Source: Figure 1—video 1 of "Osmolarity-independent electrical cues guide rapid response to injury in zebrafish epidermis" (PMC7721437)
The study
The authors wound the tailfin of living, anaesthetised zebrafish larvae, 3 days post fertilization, film the basal cells of the two-layered epidermis, and ask which cues tell these cells that the tissue has been injured.

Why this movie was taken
It compares two ways of wounding. Top panel, laceration: a fine glass needle impales the tail dorsal and ventral to the end of the notochord and is dragged posteriorly, tearing the fin. Bottom panel, tail transection: a scalpel cuts off the tail posterior to the notochord, perpendicular to the body axis. The two panels are different larvae. Basal cells express LifeAct-EGFP, which labels filamentous actin (shown in grey; brighter means more signal). The line also carries a myosin light chain-mApple marker, which is not shown. Each frame is a maximum-intensity projection of a spinning-disk confocal stack, 30 s apart; the printed clock runs from 0.0 to 26.0 min. The wounded end is at the right in both panels. Scale bar 100 µm.

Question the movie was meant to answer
How do the basal cells and the surrounding tissue behave over time after each type of wound, and in what ways are the two responses alike or different?

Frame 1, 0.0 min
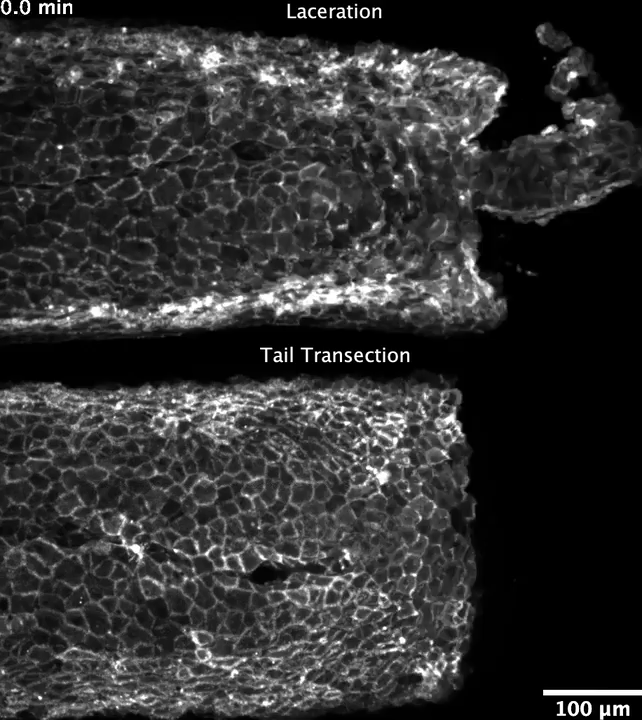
The larval tailfin is wrapped in a two-layered epidermis: superficial cells seal it from fresh water, and basal cells beneath them sit on a basement membrane. Intact basal cells form a quiet sheet with actin concentrated at their cortex. From other work on larval fish, wounded basal cells can crawl on lamellipodia while superficial cells close by a contractile actin cable. A breach also lets hypotonic water dilute the interstitial fluid, alters tissue tension and electrical potentials, and releases signals from damaged cells. By comparing two injuries, the experiment asks which behaviours are common to wounding and which depend on how the tissue was torn.

At the start of the clock, both sheets are already open. Away from the wounds, basal cells still tile as polygons outlined by LifeAct. The lacerated fin keeps a strip of tissue trailing between two tears, and nearby cells have patchy, crumpled actin and blurred borders, probably from needle shear. The transected fin ends in a comparatively straight cut, with recognisable polygonal cells almost to its edge. No continuous actin cable lines either margin, and a static frame cannot show whether cells are migrating. LifeAct is also bright along the dorsal and ventral fin, partly because cells there are narrow and crowded in projection.

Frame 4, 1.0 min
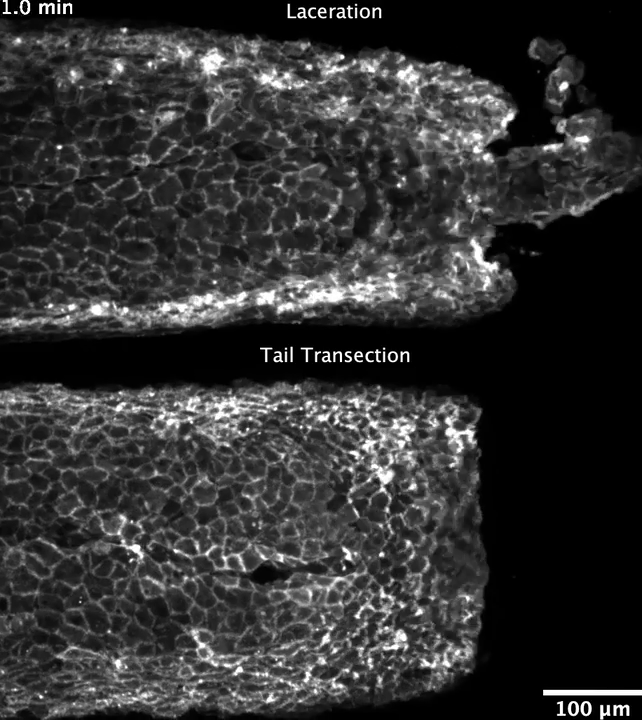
Both epidermal sheets now advance toward the open wound, probably because the basal cells near it have begun to spread and crawl. Each margin moves about 8-10 µm distally in the minute, through both half-minute steps, and cells 50 µm behind it move almost as fast. Cells beside the notochord stay in place, so this is local extension, not drift of the larva. Elastic unfolding or osmotic swelling of the torn tissue could contribute, and individual lamellipodia cannot be resolved here.

The transected fin changes most. Its outermost cells lose their crisp polygonal outlines and become dim and smeared, as expected if they flatten. Behind them, over roughly the last 100 µm, LifeAct gathers into bright clumps along cell borders, suggesting rapid actin remodelling beyond the cut row. The lacerated fin already had such disordered actin, so its response may have started before the clock. Its lobes advance while the trailing strip draws back toward the body, by retraction or recoil. Neither margin has formed a continuous actin cable.

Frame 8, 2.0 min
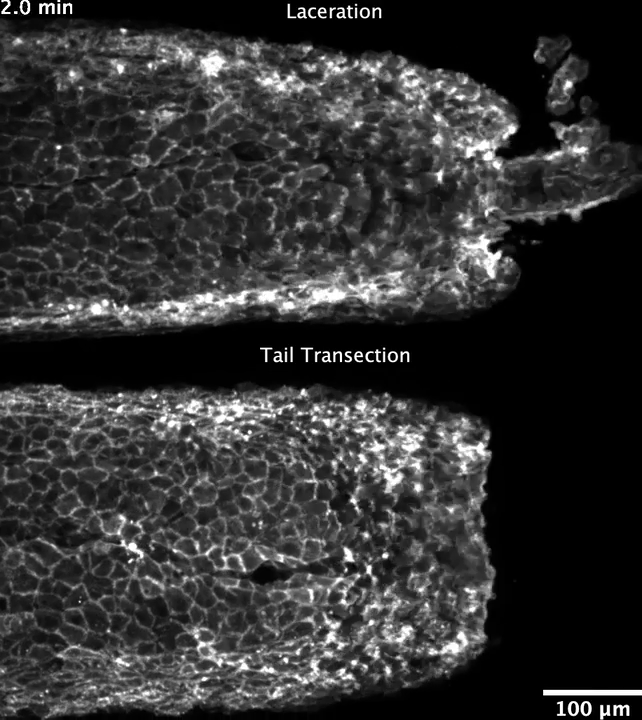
The wound response now recruits basal cells well behind the margins, and in the transected fin the recruitment spreads headward. Cells there that were still clear polygons at 1.0 min lose their outlines in sequence away from the cut. The belt of LifeAct clumps moves about 40 µm in the minute, to roughly 145 µm from the edge. Polygons beside the notochord persist, as expected if cells are shearing and spreading locally while a cue travels inward. Dilution of interstitial fluid, a tension change, an electrical change or a diffusing signal could each do this; LifeAct cannot tell them apart.

Borders in the lacerated fin also blur farther toward the head, so its response was not complete at the start. Its lobe tips have nearly stopped, gaining at most 3 µm, but cells between and behind the two tears speed up to about 11-12 µm/min. The tissue is therefore being drawn into the tears rather than extending evenly.

The transected margin still advances, about 5-8 µm along most of the cut. Its corners round off and the cut face shortens, so tissue probably converges as it extends. No continuous actin cable is visible, though superficial cells, unlabelled here, could contract unseen.

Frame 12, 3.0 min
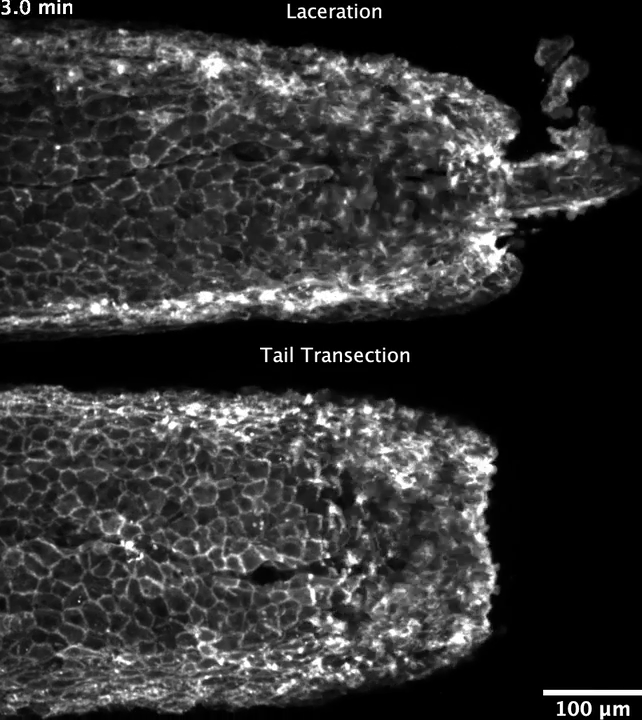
The transected sheet now seems to respond as a travelling front: LifeAct first clumps at cell borders, then cells behind smear and dim, probably as they flatten and move toward the cut. The belt of clumps seen at 2.0 min has partly given way to a broad dim zone, while new clumps appear at its headward side. The front gained only about 10-20 µm this minute, so recruitment is slowing. Polygons beside the notochord barely move, so the intervening tissue is probably stretching.

LifeAct also rises in patches along the previously dim cut edge. Crowding of arriving cells or local actin assembly could explain this; it is not a continuous cable. The corners advance about 5-8 µm, the middle less.

In the lacerated fin, the lobe tips hardly advance, but the inner ends of both tears shift distally by roughly 8-10 µm, and LifeAct concentrates around the strip's base. Central cells behind lose more definition. Both wounds therefore draw tissue distally, but laceration focuses it into the tears.

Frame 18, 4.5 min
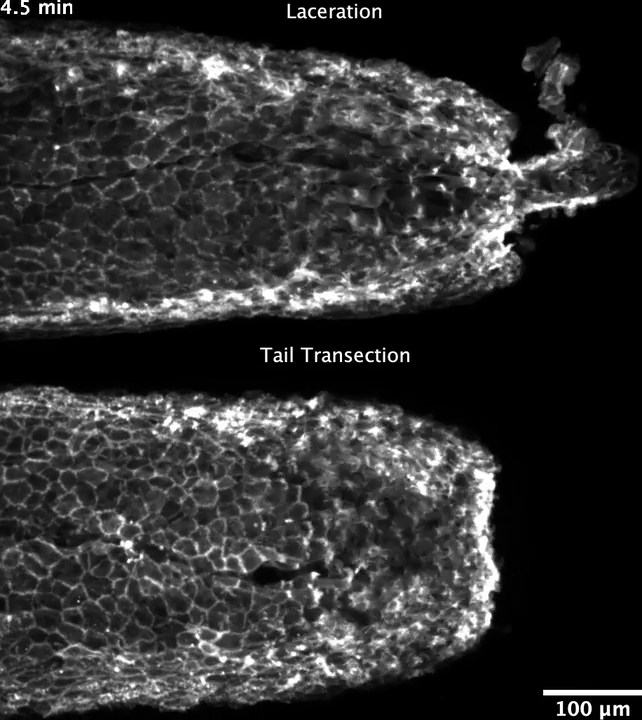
Basal cells in the transected fin now appear to be piling up at the cut. LifeAct joins from patches into a nearly continuous band along the whole cut face within the first minute, then holds, while the edge advances only about 3-5 µm. Cells 30-100 µm behind it travel 13-18 µm in the same 1.5 min, so they are closing up on a nearly fixed margin. The band is lumpy and roughly 10-20 µm deep, so compacted cells explain it more readily than a thin purse string. Local actin assembly could add to it, and superficial cells are unlabelled.

Recruitment still reaches headward, but slowly. The belt of clumps shifts only about 20 µm toward the body and is still present, and cells behind it are just beginning to move. Cells beside the notochord stay put, suggesting that the cue weakens with distance or time.

In the lacerated fin, cells keep converging on the tears at up to about 11 µm/min: those behind the strip move 15-17 µm and the inner tear ends about 12 µm, while the lobe tips stay still. LifeAct streaks lean toward the strip's base and dark gaps open centrally, probably as cells stretch behind those moving ahead.

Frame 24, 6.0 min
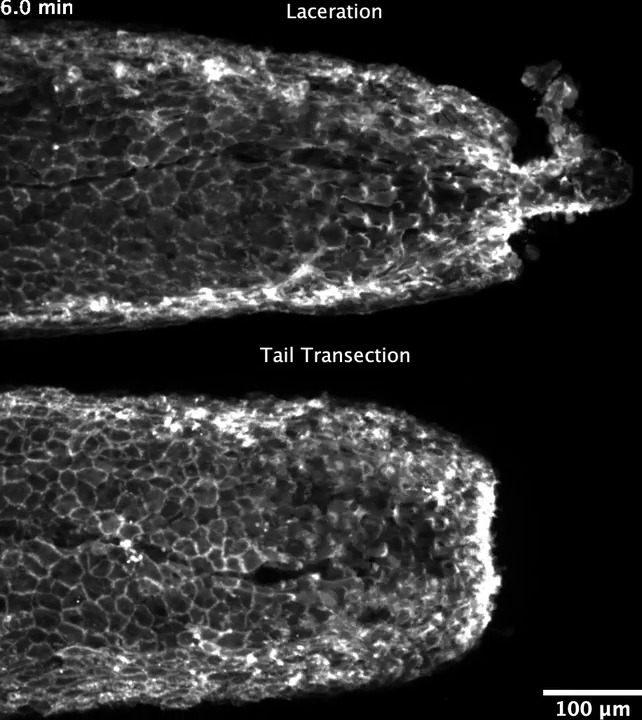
Basal cells in both fins keep streaming toward the wound although the margins have almost stopped, so arriving cells are compacting there. Behind the lacerated strip, actin streaks travel steadily distally, about 10 µm in 1.5 min, and the strip's base shifts nearly as far while the lobe tips stay put. Cell borders, blurred until now, sharpen into stretched outlines pointing toward the tears. Probably these cells are regaining cortical actin while being pulled or crawling as a connected sheet; LifeAct alone cannot separate the two.

The transected fin flows at least as fast: cells 40-110 µm behind the cut move about 12-15 µm while the edge gains only 1-2 µm. Its LifeAct band becomes brighter and more solid, which supports crowding, with local actin assembly still possible. The zone just behind it darkens, consistent with thinning as cells leave, and short actin arcs appear there, perhaps at the fronts of spreading cells.

Inward recruitment continues: polygons at the boundary dim over roughly another 30-40 µm headward, now without a bright belt of clumps, and the most headward responding cells begin to move late. Those beside the notochord remain intact.

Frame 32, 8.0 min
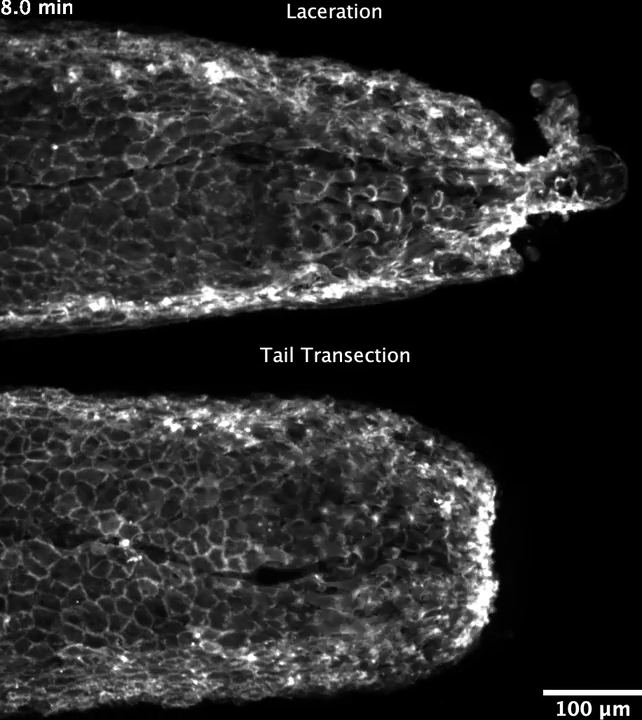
Basal cells in the lacerated fin now look polarized as well as stretched. Behind the strip, the elongated streaks give way to curved outlines, many with a bright LifeAct arc bulging toward the tears, and to small rings closer to the strip. These arcs could be leading edges of crawling cells or cortex bunched where neighbours overlap. A closer recording from the same study shows basal cells with ruffled, wound-facing lamellipodia, which favours leading edges, but they are not resolved here. The cells move 6-10 µm in two minutes, slower than before. Headward of them, polygon borders fade into a new dim gap, probably as cells leave or thin. The lobes do not advance. The strip's tip rounds into a thin-walled balloon, perhaps by osmotic swelling or resealing.

The transected fin is still flowing. Its edge stays put, but cells 60-170 µm behind it move 10-14 µm, while those nearest the margin slow as they run into the crowded band. That band stops gaining; its lumpier look at 8.0 min comes with an abrupt dimming of the whole fin and is probably optical. Thin cell outlines begin to return behind it. The LifeAct-free hole along the midline, present from the start and probably a lateral line neuromast, is drawn out distally by this flow.

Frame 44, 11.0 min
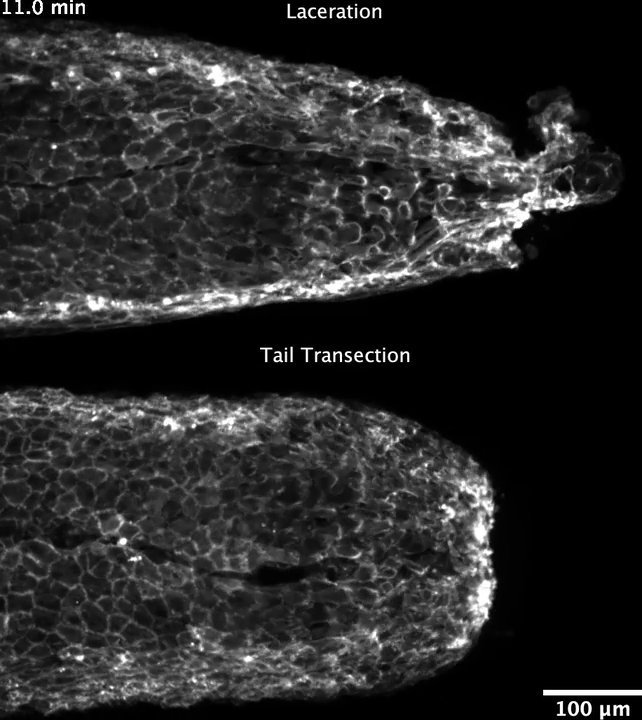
Basal cells in both fins are slowing and shifting toward restoring an ordered actin cortex. Behind the lacerated strip, the same LifeAct arcs and rings persist for three minutes and creep about 7 µm toward the tears, several-fold slower than the earlier streaming. Such durable arcs travelling with their cells suggest stable cortex or overlapped borders as much as active leading edges. Between the ventral lobe and the strip's base, straight parallel LifeAct strands sharpen, probably cells stretched along a line of tension, although folding could align them too. The dorsal lobe regains elongated cell outlines. The balloon at the strip's tip loses a small dorsal chamber, while its main chamber stays inflated, so part of it has drained or collapsed.

In the transected fin, the edge holds and its LifeAct band dims slightly and breaks into patches, while outlines return through the formerly smeared zone. Cells there still move 6-10 µm at first but fall to 1-2 µm/min by 11.0 min, stopping earliest beside the margin and last toward the body. This fits a flow that jams from the cut inward as cells rebuild their cortex. The midline hole reaches about twice its starting length, showing how far the surrounding sheet has stretched.

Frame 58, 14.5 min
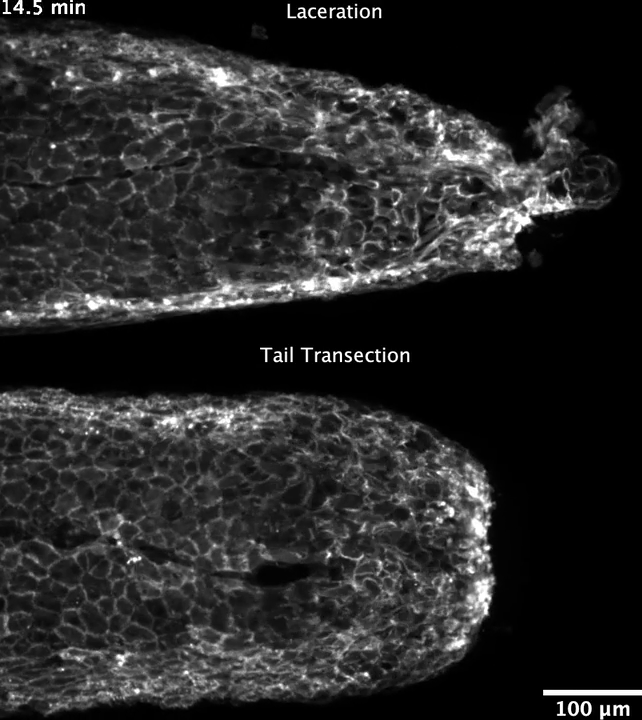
Basal cells in both fins are rebuilding a connected actin cortex, and the lacerated fin is catching up. Behind its strip, isolated LifeAct arcs become joined into more complete outlines, while recognisable arcs still creep about 6 µm toward the tears in 3.5 min. Because the lobe tips stay put, slow convergence and border repair overlap: cells probably rebuild their junctional cortex while still being drawn distally. The dorsal lobe also resolves into more distinct cells, whereas borders in the dim zone headward remain faint. The parallel strands beside the ventral lobe persist, consistent with tension or folding held for minutes. A LifeAct-free hole on this fin's midline, also present from the start and probably a neuromast, has opened into a long dark slit as the sheet beside it stretches.

The balloon on the strip keeps its size as one rounded, thin-walled chamber, so the loss of its dorsal part did not spread.

In the transected fin, outlines fill much of the formerly smeared zone, though many remain irregular. The last headward cells creep 2-5 µm and then stop, about 13 min after the clock began. The cut edge holds and its bright band stays patchy, favouring reorganisation in place over renewed advance.

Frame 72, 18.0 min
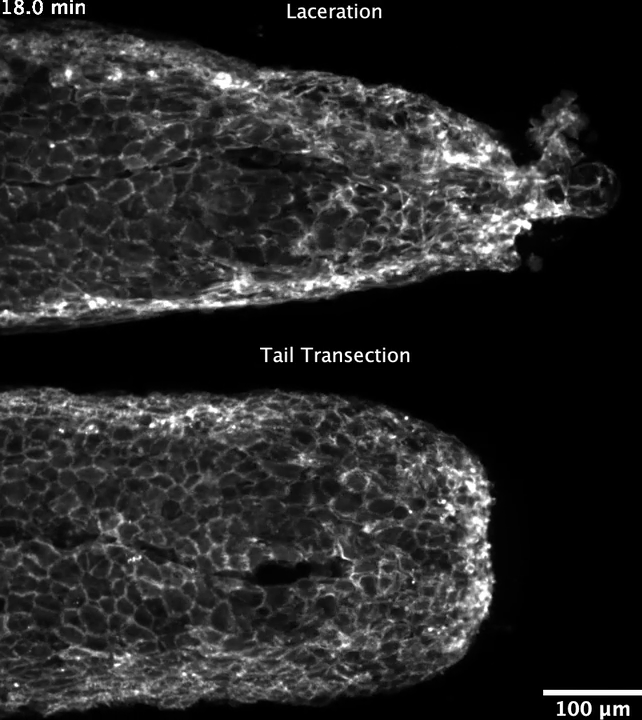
Basal cells in the transected fin have largely restored a continuous cortex and no longer move. LifeAct now outlines polygons through much of the zone that was smeared, while the cut edge holds and its crowded margin stays bright but patchy. The stretched midline hole, probably a neuromast, keeps its length. Spiky LifeAct gathers at its distal end, perhaps where cells bordering it bear tension, although a fold leaving the projected volume could look similar.

The lacerated fin is following the same course more slowly. Behind the strip, most thick arcs give way to thinner, joined outlines, which still creep roughly 5 µm toward the tears. At the headward side of this group, several cells occupy larger areas with fuzzy LifeAct rims, probably spreading into the thinned zone. The parallel strands beside the ventral lobe break up into a network, so the alignment from tension or folding is relaxing. The lobe tips stay put and the balloon remains round.

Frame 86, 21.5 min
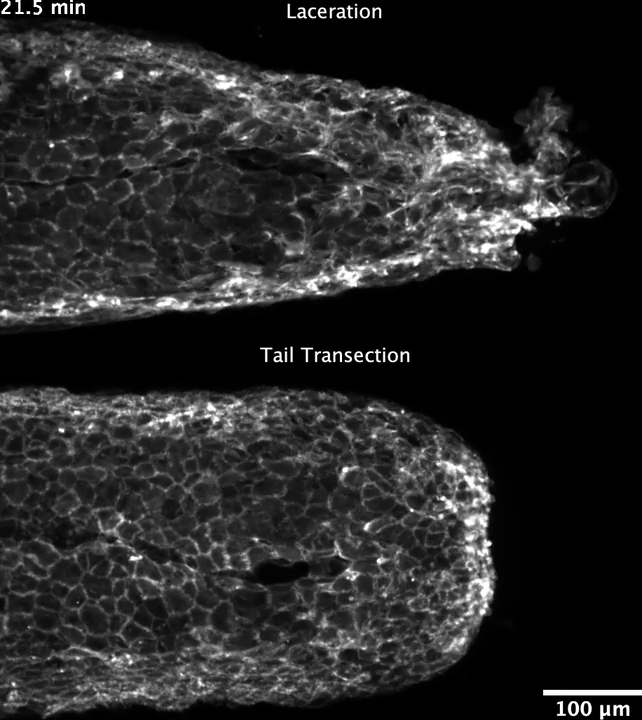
Basal cells in the lacerated fin are coming to rest as they repair their cortex. Most thick LifeAct outlines behind the strip thin or break up, and their cells shift distally by only about 1-3 µm, up to 5 µm in places, with speed falling toward zero by the end. At the headward side of this group, fresh curved LifeAct rims bulge distally, as though rear cells are polarizing, pushing under neighbours or assembling cortex along shared borders. The dark slit around the probable neuromast stays long and dark. Strands gather and turn across the dorsal side of the strip's base, probably where compressed cells fold or share tension. The lobe tips and balloon stay put.

The transected sheet is nearly settled. Its edge does not advance, and the cells just behind it now resolve as small polygons, which supports lasting crowding there. The midline hole shortens slightly as its narrow distal neck brightens, probably because bordering cells spread over it.

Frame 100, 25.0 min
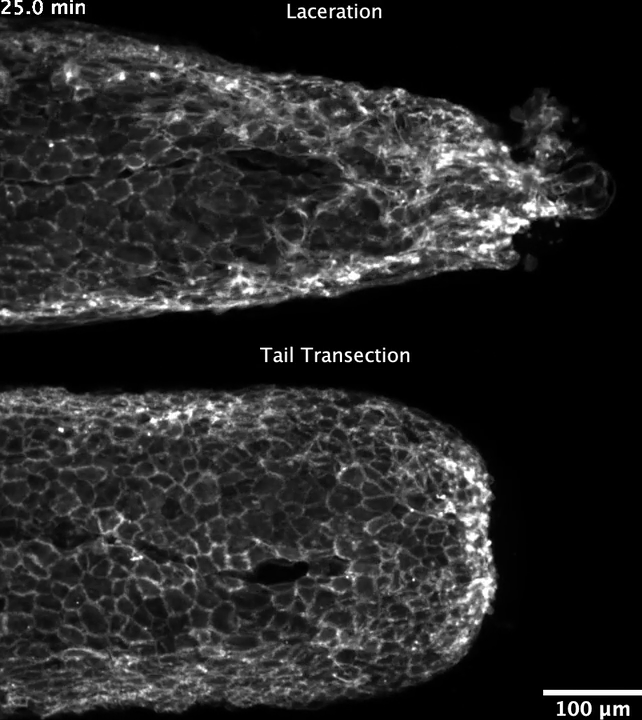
Basal cells in the lacerated fin are now joining their actin into a shared network, with the distal flow essentially over. The curved LifeAct rims at the headward side of the former moving group close, within about two minutes, into rounded outlines whose thick borders meet at star-shaped junctions and continue as strands toward the strip's base. These cells shift at most about 4 µm in 3.5 min, so the rims were probably, at least in part, cortex being assembled along shared borders rather than fronts of crawling cells. Straight strands between vertices suggest neighbours are transmitting tension, but LifeAct does not measure force, and overlapped edges could look similar. The dark slit around the probable neuromast stays open without lengthening, and the lobes and balloon hold still.

The transected sheet barely changes: polygons sharpen slightly, the last bright clumps beyond the midline hole fade, and the crowded margin stays put. The two fins thus approach a similar quiet state, with laceration leaving the more distorted sheet.

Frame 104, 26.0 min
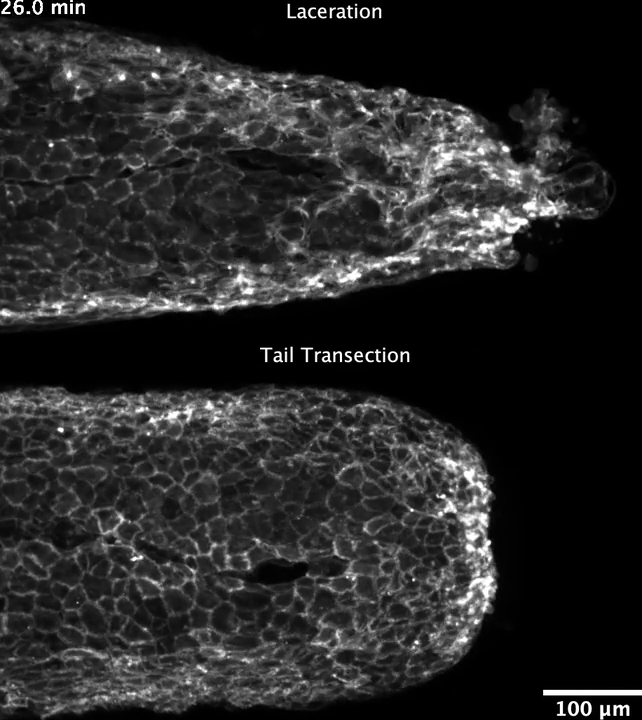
Basal cells in both fins are at rest by the end of the movie, with only slight local remodelling left in the lacerated one. Behind its strip, a few strands near the star-shaped junctions thin, and one rounded outline narrows slightly, while the junctions move no more than about 2 µm. The actin network is therefore still turning over without carrying the sheet distally; tension along those strands may be easing, though a minute is too short to tell. The dark slit around the probable neuromast, the transected sheet and its edge do not visibly change.

Both wounds thus provoked distal movement at similar peak speed, about 10-12 µm/min, disorder reaching about 200 µm from the margin, and cortical rebuilding. Laceration peaked earlier, drew cells into the tears, then crept on until about 20 min and left a distorted sheet. Transection peaked at about 4-5 min behind a nearly fixed edge, stopped by about 13 min and left a crowded margin with orderly polygons. LifeAct alone cannot identify the cue.

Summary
Basal cells, lying beneath the superficial cells and on a basement membrane, normally form a quiet sheet with cortical actin. Both wounds made this sheet move toward the opening within a minute. By 3.0 min the transected edge had advanced about 17 µm, and LifeAct disorder had spread about 160 µm headward, first as clumps at borders, then as dim, smeared cells. Cells beside the notochord stayed put, so the tissue between was probably stretching; a midline hole in the basal sheet, probably a lateral line neuromast, was drawn out in both fins. The transected edge gained little after 4.5 min, but cells behind it flowed at up to 10-12 µm/min until about 6 min and stopped by about 13 min, packing into a bright margin. The lacerated lobes stopped early too, while tissue behind them converged on the tears, fastest at 2-4.5 min, then slowed to about 3 µm/min by 8 min and stopped soon after 20 min. LifeAct formed arcs and rings there by 8.0 min. Outlines returned from about 8-11 min after transection and were largely continuous by 18.0 min. Crawling, elastic recoil and superficial-cell contraction could all contribute. In a companion recording, cells of a fin torn in isotonic sodium chloride hardly moved distally, so recoil alone is unlikely; other work also finds that isotonic medium inhibits this migration (PMC11361710).

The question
Partly answered. Both wounds produced prompt distal movement of similar peak speed, disorder and movement reaching about 200 µm from the margin, and later cortical rebuilding (0.0, 3.0, 8.0 and 18.0 min). They differed in geometry and timing. Transection moved cells along the whole cut; the edge stalled by about 4.5 min, cells jammed behind it over the next 8 min, and polygons returned behind a compact margin (8.0 and 26.0 min). Laceration focused movement on the tears, peaked earlier, crept on to about 20 min and left stretched cells, strands and a tapered fin (8.0 and 26.0 min). One larva per wound cannot show which differences are typical, and laceration had disordered actin before the clock began. The movie does not identify the cue.

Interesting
1. Recruitment slows and stops at a similar distance in both fins. After transection the disorder front lies roughly 100 µm from the edge at 1 min, 145 µm at 2 min and little over 200 µm by 8 min; cells about 180 µm away start moving near 3 min, those about 200 µm away near 5.5 min, and cells farther off barely move. A diffusing or diluting cue could do this, as could a decaying mechanical pull. The slowing is fairly certain, the cause is not. Test: track cells and the front in isotonic bath, and with tension released by laser cuts.

2. LifeAct arcs persist for minutes in the lacerated fin (8.0-11.0 min), then give way to joined outlines, with star-shaped junctions by 25.0 min after flow has ended. Crawling fronts might become shared, load-bearing cortex, or the arcs may be overlapped borders. Low to moderate confidence. Test: mosaic LifeAct with a junction marker, then ablate strands and measure recoil.

3. The lacerated strip's tip becomes a thin-walled balloon by 8.0 min, loses a small dorsal chamber by about 11 min and keeps the rest inflated. It may be resealing and swelling osmotically. The shape change is clear, the mechanism is a guess. Test: change bath tonicity and follow a dye for leakage.

